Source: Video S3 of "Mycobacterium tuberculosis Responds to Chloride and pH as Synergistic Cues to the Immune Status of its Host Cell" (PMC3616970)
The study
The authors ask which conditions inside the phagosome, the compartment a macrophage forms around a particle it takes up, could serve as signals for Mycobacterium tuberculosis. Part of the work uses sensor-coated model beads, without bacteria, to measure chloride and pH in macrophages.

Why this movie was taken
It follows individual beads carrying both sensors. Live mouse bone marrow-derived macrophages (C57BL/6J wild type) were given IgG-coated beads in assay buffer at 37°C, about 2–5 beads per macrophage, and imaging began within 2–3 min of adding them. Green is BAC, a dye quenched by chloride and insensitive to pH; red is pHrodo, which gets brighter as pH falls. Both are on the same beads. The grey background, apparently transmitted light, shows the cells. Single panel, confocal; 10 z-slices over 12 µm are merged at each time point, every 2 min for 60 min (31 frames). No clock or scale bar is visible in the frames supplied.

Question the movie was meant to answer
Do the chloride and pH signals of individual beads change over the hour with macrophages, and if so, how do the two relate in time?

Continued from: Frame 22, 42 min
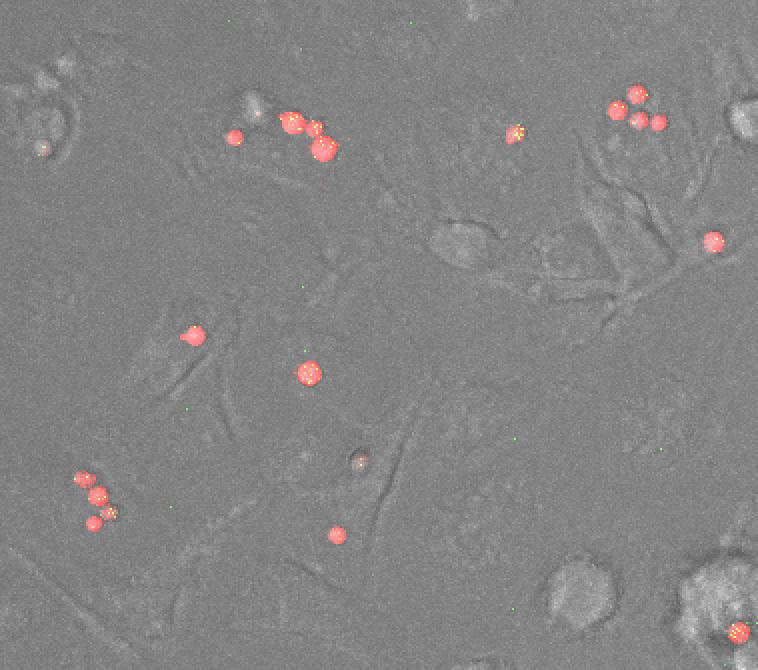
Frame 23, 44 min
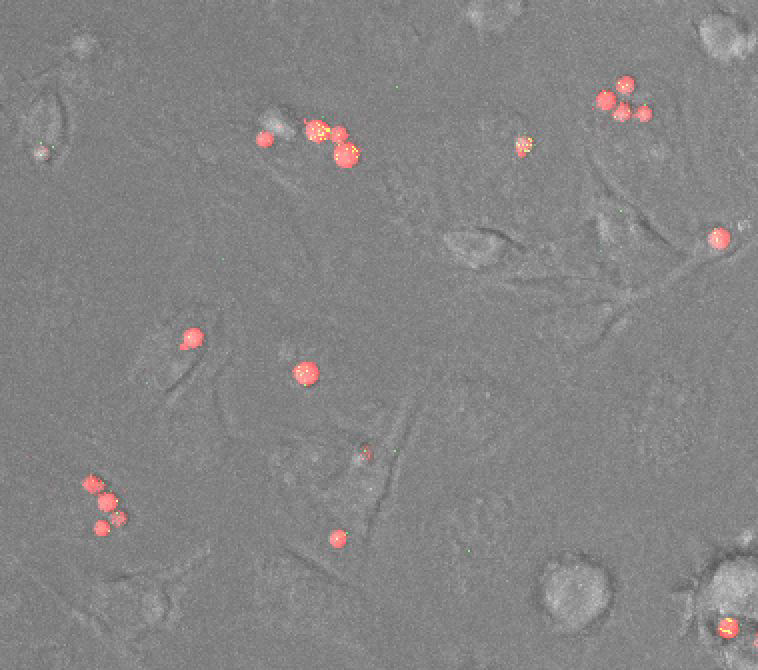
Established phagosomes stay acidified with strong pHrodo, and the macrophages mainly move them. In the upper left, the three touching beads and their solitary neighbour shift again in the same direction by about a bead diameter. This time the grey body moves with them, still bearing its faint pHrodo spot, so my reading that it is not anchored there is weakened: it may be a compartment, or part of the same macrophage, that shifts independently at times.

A short pHrodo-positive projection extends from one of those beads, and the spread-cell bead's bud swings around its side. The top bead carries a pHrodo-positive lobe with almost no BAC, which swings from beside it to below it. Attached acidic vesicles or tubules fit, though small beads remain possible.

The long-dark bead shows only a fragment of pHrodo beside a refractile body, probably a depth change. BAC gains on one upper-left bead without a pHrodo change are within flicker. The oval macrophage near the centre narrows and tapers again, re-elongating within 2 min.

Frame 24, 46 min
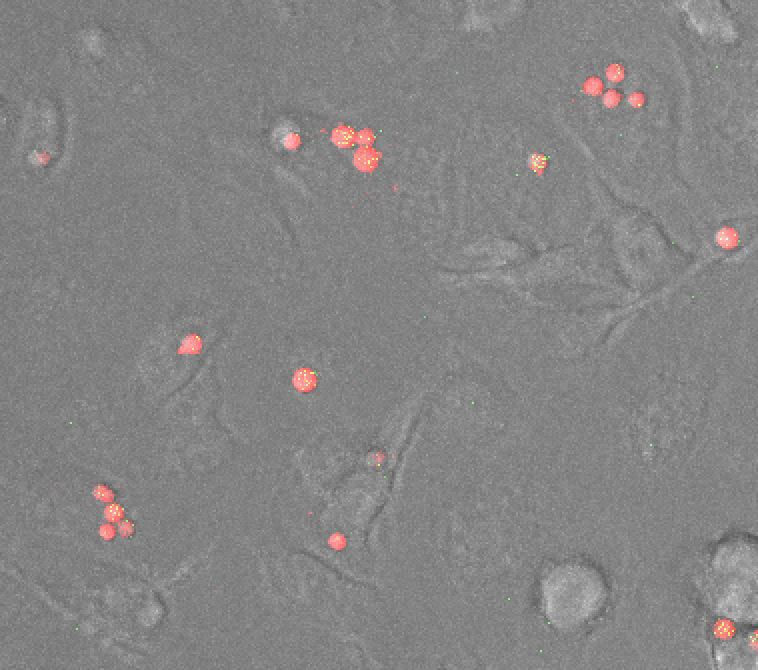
Acidified phagosomes hold their plateau while macrophages keep moving them and probably bud small acidic vesicles from them. In the upper left, the projection on the first bead is gone and a separate pHrodo spot lies just beyond that side, as pinching off would leave. Another spot appears past the third bead, and others lie near the four-bead group and inside the cell below centre. Membrane traffic carrying shed sensor fits this spread better than tiny beads, though fragments remain possible.

The upper-left beads and their solitary neighbour again advance together by about a bead diameter. The grey body lags, so the neighbour now overlies it. The four-bead group moves in a different direction, so this is cell or phagosome movement.

The long-dark bead regains dim, fuller pHrodo, supporting a depth change at 42–44 min. BAC pixels increase on several beads, but background specks do too, so this is probably noise, not chloride loss. The oval macrophage near the centre flattens and spreads along its neighbour.

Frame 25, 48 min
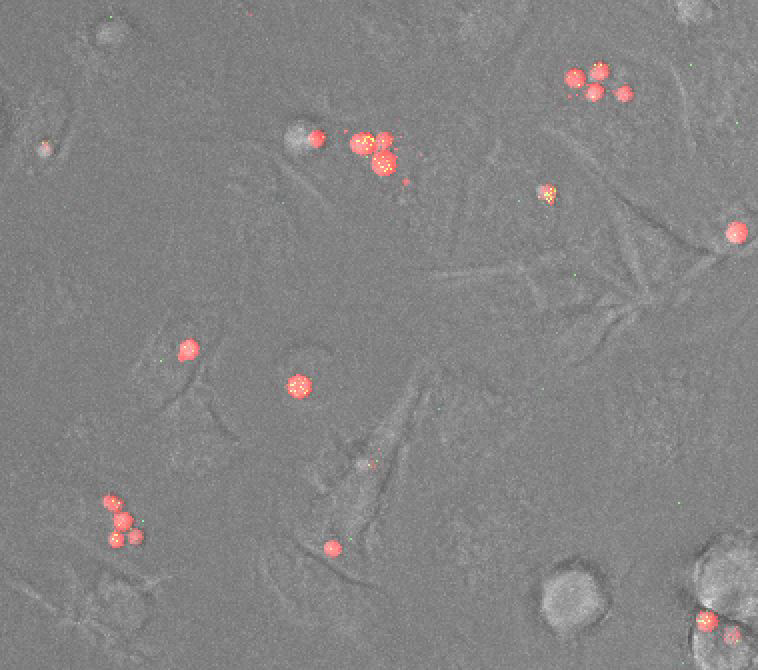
Phagosomes hold their acid plateau, while the macrophages keep carrying them. In the upper left, the three touching beads, their solitary neighbour and the grey body again advance in the same direction, the beads by about one bead diameter. The pHrodo spot just behind the first bead keeps pace, and the larger spot ahead of the group moves less. That shared motion, with several fainter spots nearby, strengthens the reading of acidic vesicles within one macrophage, though it does not show how they formed.

The upper-right four-bead group moves the opposite way with its own small spot, and the top bead travels further than either, so each cell moves independently. A faint rounded outline appears beside the central bead, probably part of the thin cell holding it. The flattened macrophage near the centre thins into narrow processes.

The long-dark bead is again a pHrodo fragment beside its refractile body, probably a depth change. At lower right, two granular macrophages now abut: the bright bead lies at their boundary, and a second, dimmer bead lies over the lower cell. BAC changes remain within flicker.

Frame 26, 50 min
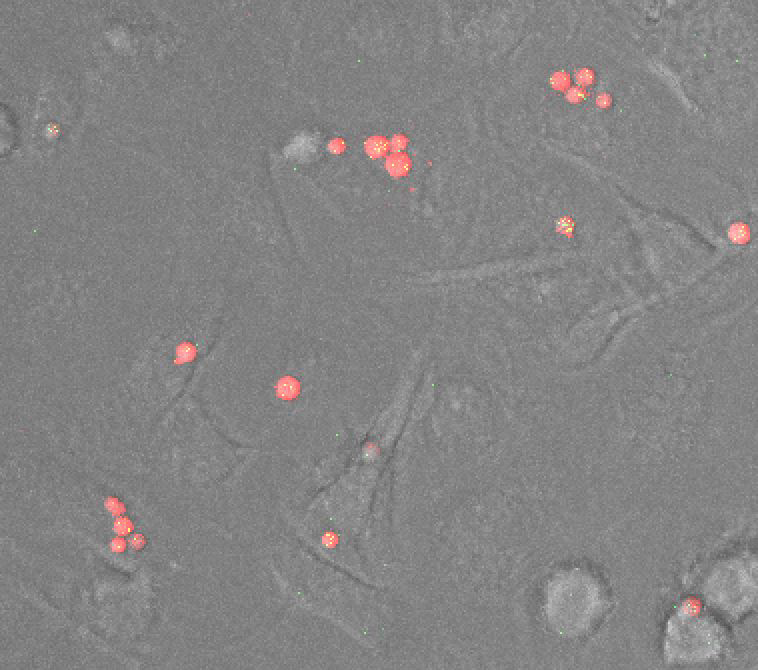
Phagosomes hold their acid plateau, with no consistent BAC change, while macrophages keep moving them at different rates. In the upper left, the solitary neighbour advances further than the three touching beads, narrowing the gap, so these phagosomes can shift relative to one another, as motor-driven transport inside a moving cell could produce. The two small pHrodo spots ahead advance with the cluster, consistent with acidic vesicles in the same macrophage. The grey body barely moves and separates from the neighbour, again arguing that it is not anchored there.

The top bead travels furthest, nearly two bead diameters, and keeps its pHrodo-positive lobe, so the lobe is attached. The four-bead group continues the opposite way.

At lower right the two granular macrophages pull apart. The bead at their boundary stays at the edge of the smaller lower cell, which therefore probably holds it; the dimmer second bead is no longer seen. The bead's pHrodo drops by roughly 40% in this step as the cell shifts, more likely through depth than alkalinisation. The long-dark bead again shows dim pHrodo across its refractile body, so 48 min was a depth effect. The outline beside the central bead has gone, so my link to its host cell is uncertain.

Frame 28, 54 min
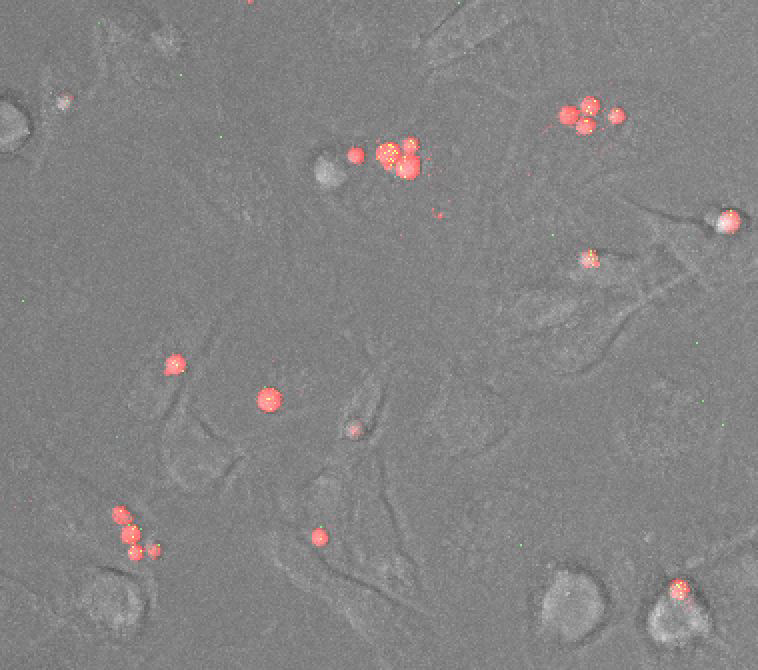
Phagosomes hold their acid plateau, with BAC still only flickering, while small pHrodo-positive structures become more evident around them. A faint string of specks trails from the upper-right four-bead group, and more are scattered ahead of the upper-left cluster. Two groups showing this favours acidic vesicles or fine tubules carrying shed sensor, though bead fragments remain possible; the larger spot ahead of the cluster cannot be followed through the interval.

The solitary upper-left bead closes further on the cluster, and the grey body now follows, so its coupling to them remains variable. An elongated macrophage withdraws its long process and thickens beside the top bead, which travels nearly two bead diameters with its lobe and now lies at that cell's edge, possibly inside it.

At lower right, the bead at the smaller granular cell's edge regains pHrodo, which supports a depth effect at 50 min. The long-dark bead, still dim for pHrodo, lies in a narrowing cell region and separates slightly from its strongly acidified companion. They may occupy different macrophages, so my single-cell placement is uncertain.

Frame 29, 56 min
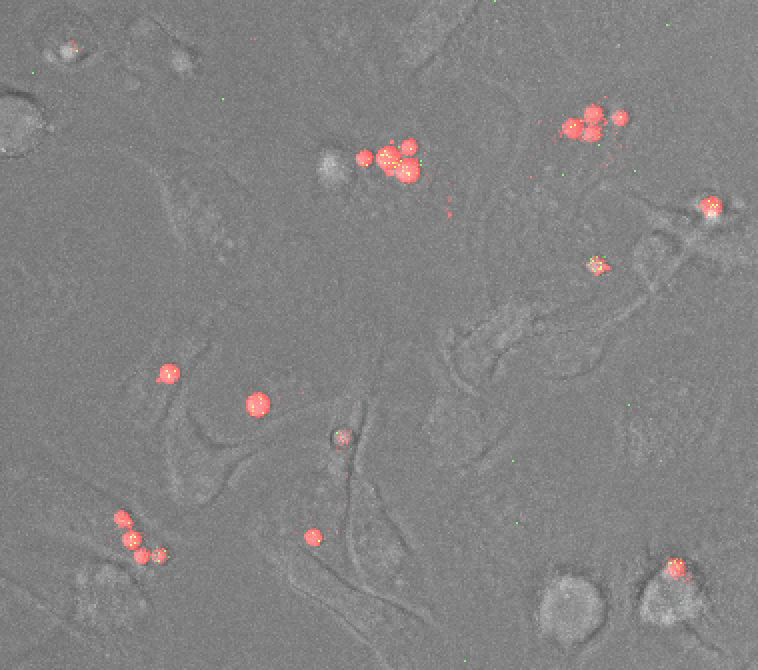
Phagosomes hold their acid plateau while macrophages rearrange them, and pHrodo-positive specks gather more densely around the upper-right four-bead group. There, specks dot the beads' margins and extend beyond them as the group shifts and turns slightly. Acidic vesicles or tubules carrying shed sensor remain the likeliest explanation, though fragments are not excluded. Specks also lie below the bead at the edge of the lower-right granular cell, but that cell carried a second, dimmer bead earlier, so they may be that bead out of depth.

The thickened cell body beside the top bead is gone and cell outlines now lie well away, yet the bead moves only slightly. That weakens my suggestion that this macrophage holds it; a thinner cell may. Its lobe persists, and its extra BAC pixels come without clear pHrodo loss, so one frame does not show chloride leaving.

In the upper left, the solitary bead closes further on an almost stationary cluster, supporting independent phagosome transport. The long-dark bead brightens, returning to about its earlier best level, but is still much dimmer than the others. Depth or slow acidification could explain the gain, and a low sensor load could keep it dim.

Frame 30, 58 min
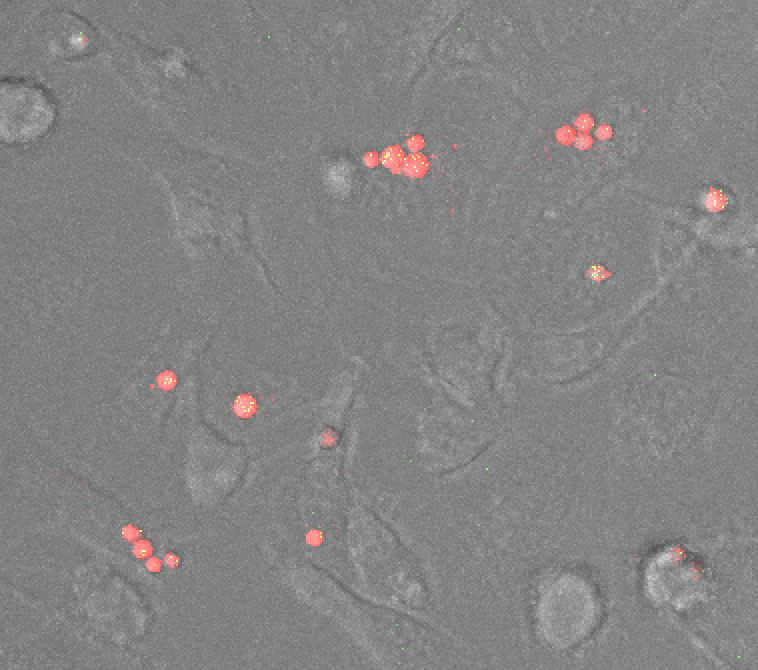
Phagosomes keep their acid plateau, and the spread-cell bead gives the clearest sign yet of membrane leaving one: its pHrodo-positive bud at 56 min is now a separate spot just beyond the same side. That is what a pinched-off acidic vesicle carrying shed sensor would look like, though a small fragment moving away remains possible. Specks ahead of the upper-left cluster now form a faint string, as vesicles or a fine tubule might.

In the upper-right group, the outlying bead closes on the other three as all four shift, so those phagosomes move relative to one another within a wider cell movement. In the upper left, the grey body advances with the beads again.

The bead in the lower-right granular cell drops from strong pHrodo to fragments as the cell shifts; a depth change is likelier than sudden alkalinisation. A second patch deeper in that cell could be its other bead. The long-dark bead brightens slightly to its strongest pHrodo so far, though it is still dim beside its neighbours, so it may be acidifying slowly. BAC pixels increase on the central and some upper-left beads without pHrodo loss, within earlier flicker.

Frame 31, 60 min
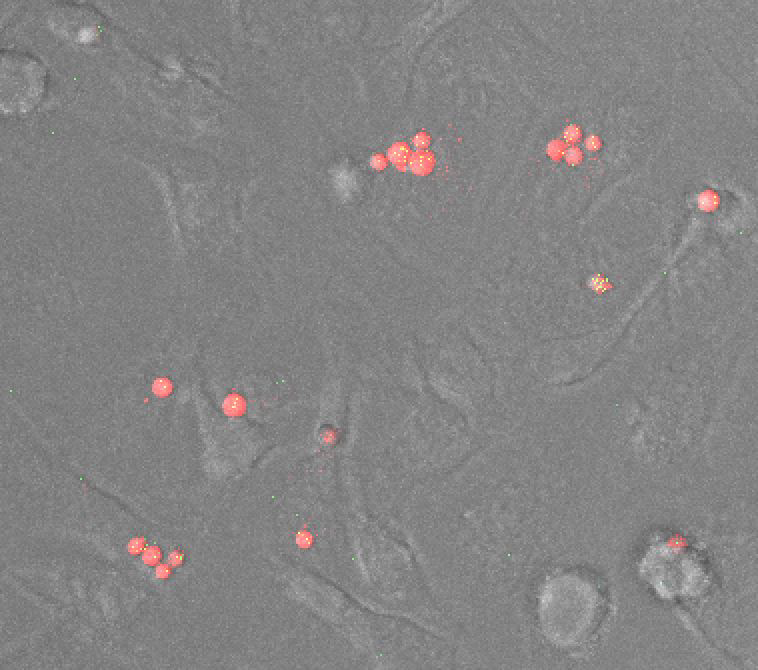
Macrophages end the hour with most followed beads in stably acidified phagosomes, and membrane traffic and transport continue. The spread-cell bead's pHrodo spot now lies slightly farther from it, yet has shifted in the same general direction. This supports a separated acidic vesicle in the same cell, though a fragment remains possible. The faint string ahead of the upper-left cluster has become a scatter of specks, which fits separate vesicles better than one continuous tubule. The upper-right group shifts with its spacing almost unchanged, while the left-hand row changes shape, so phagosomes can move together or independently.

BAC pixels increase on the lobed bead and thin on the strongly acidified bead at the cell edge to its upper right, with no matching pHrodo loss, so this is still flicker. The lower-right bead regains part of its pHrodo, supporting a depth change at 58 min. The long-dark bead holds its late gain, well below its neighbours.

Across the hour, the beads best followed from the start lost most of their BAC about 2 to 6 min before pHrodo became visible, consistent with chloride accumulating early and acidification following. pHrodo's threshold and 2-min sampling leave the exact lag uncertain.

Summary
Mouse macrophages bind IgG-coated beads, probably through Fcγ receptors, and enclose them in phagosomes. In other work, these phagosomes fuse with endosomes and lysosomes and acidify through the V-ATPase. Lysosomes are themselves rich in chloride (PMC5526669), and chloride entry can balance the pumped charge, so both routes could link the two ions.

At 0 min most beads show BAC and essentially no pHrodo. Over the first 8 min many beads lose most of their BAC, and at 8 min the first few show clear pHrodo. Acidification reaches most beads by 16 min. A fast rise takes roughly 6–10 min from first signal to plateau (upper-left cluster, central bead, right-edge bead). The four-bead group and the left row climb more slowly, from about 10 min to about 40 min. The earliest beads are at a visible plateau by about 20 min, though the brightest are near the display ceiling. Late starters are the long-dark bead (28 min, dim, with its highest signal at 58–60 min) and the right-edge bead (first hint at 32 min, full by 40 min). Followed phagosomes show no convincing sustained re-alkalinisation or BAC recovery up to 60 min; brief dips fit depth changes. Meanwhile the macrophages crawl, round up, respread and move their phagosomes, and small pHrodo-positive structures appear nearby.

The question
Largely answered in direction. Both signals change: BAC falls and pHrodo rises on most beads that can be followed, then both level off. Where both can be followed from the start, BAC falls first. The first upper-left bead loses about 70% of its BAC by 6 min and gains pHrodo at 8; its neighbour loses about 90% by 8 and gains pHrodo at 10; the central bead loses about 95% by 10 and gains pHrodo at 12. The four-bead group loses over 90% by 6 min and shows clear pHrodo at about 12. The right-edge bead loses BAC by 26 min and shows clear pHrodo at 34. The 0, 8, 20 and 40 min frames show the shift.

Bleaching and buffer do not explain this. In the study's cell-free control (Video S4), the same kind of beads keep essentially all their BAC at 8 min and about 70–80% at 60 min, with pHrodo at baseline. With a reference dye on the beads (Video S1), macrophage fields lose about two thirds of BAC by 24 min while the reference hardly changes, so loss of beads or focus is not the main cause either.

The true lag stays uncertain, because sampling is every 2 min, pHrodo has a detection threshold and residual BAC is sparse and flickers. The movie shows order and correlation, not causal coupling.

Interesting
1. Phagosomes differ in timing and speed of acidification. The right-edge bead starts late yet rises as fast as the first beads, while the four-bead group starts early and rises slowly. Uptake time, fusion history or pump supply could differ. The timing is fairly secure; the cause is not. The long-dark bead's low final pHrodo is weaker evidence for a difference in extent, because it was nearly blank for BAC at the start and may carry little dye. Test with an outside-bead stain, per-bead ratiometric calibration, and LAMP1 or V-ATPase reporters.

2. pHrodo-positive buds and specks accumulate around acidified beads, and one bud becomes a separate spot at 58 min. Phagosomes may export sensor in vesicles or tubules. Confidence is moderate, because bead fragments could look alike. Test with a membrane marker, fast imaging, and inhibition of microtubules or tubulation.

3. Grouped phagosomes travel together for many bead diameters, yet the solitary upper-left bead closes on its cluster by 60 min. Cell migration plus motor transport could explain this. The movement is clear; the mechanism is a guess. Test with a cell-membrane label and dynein inhibition.

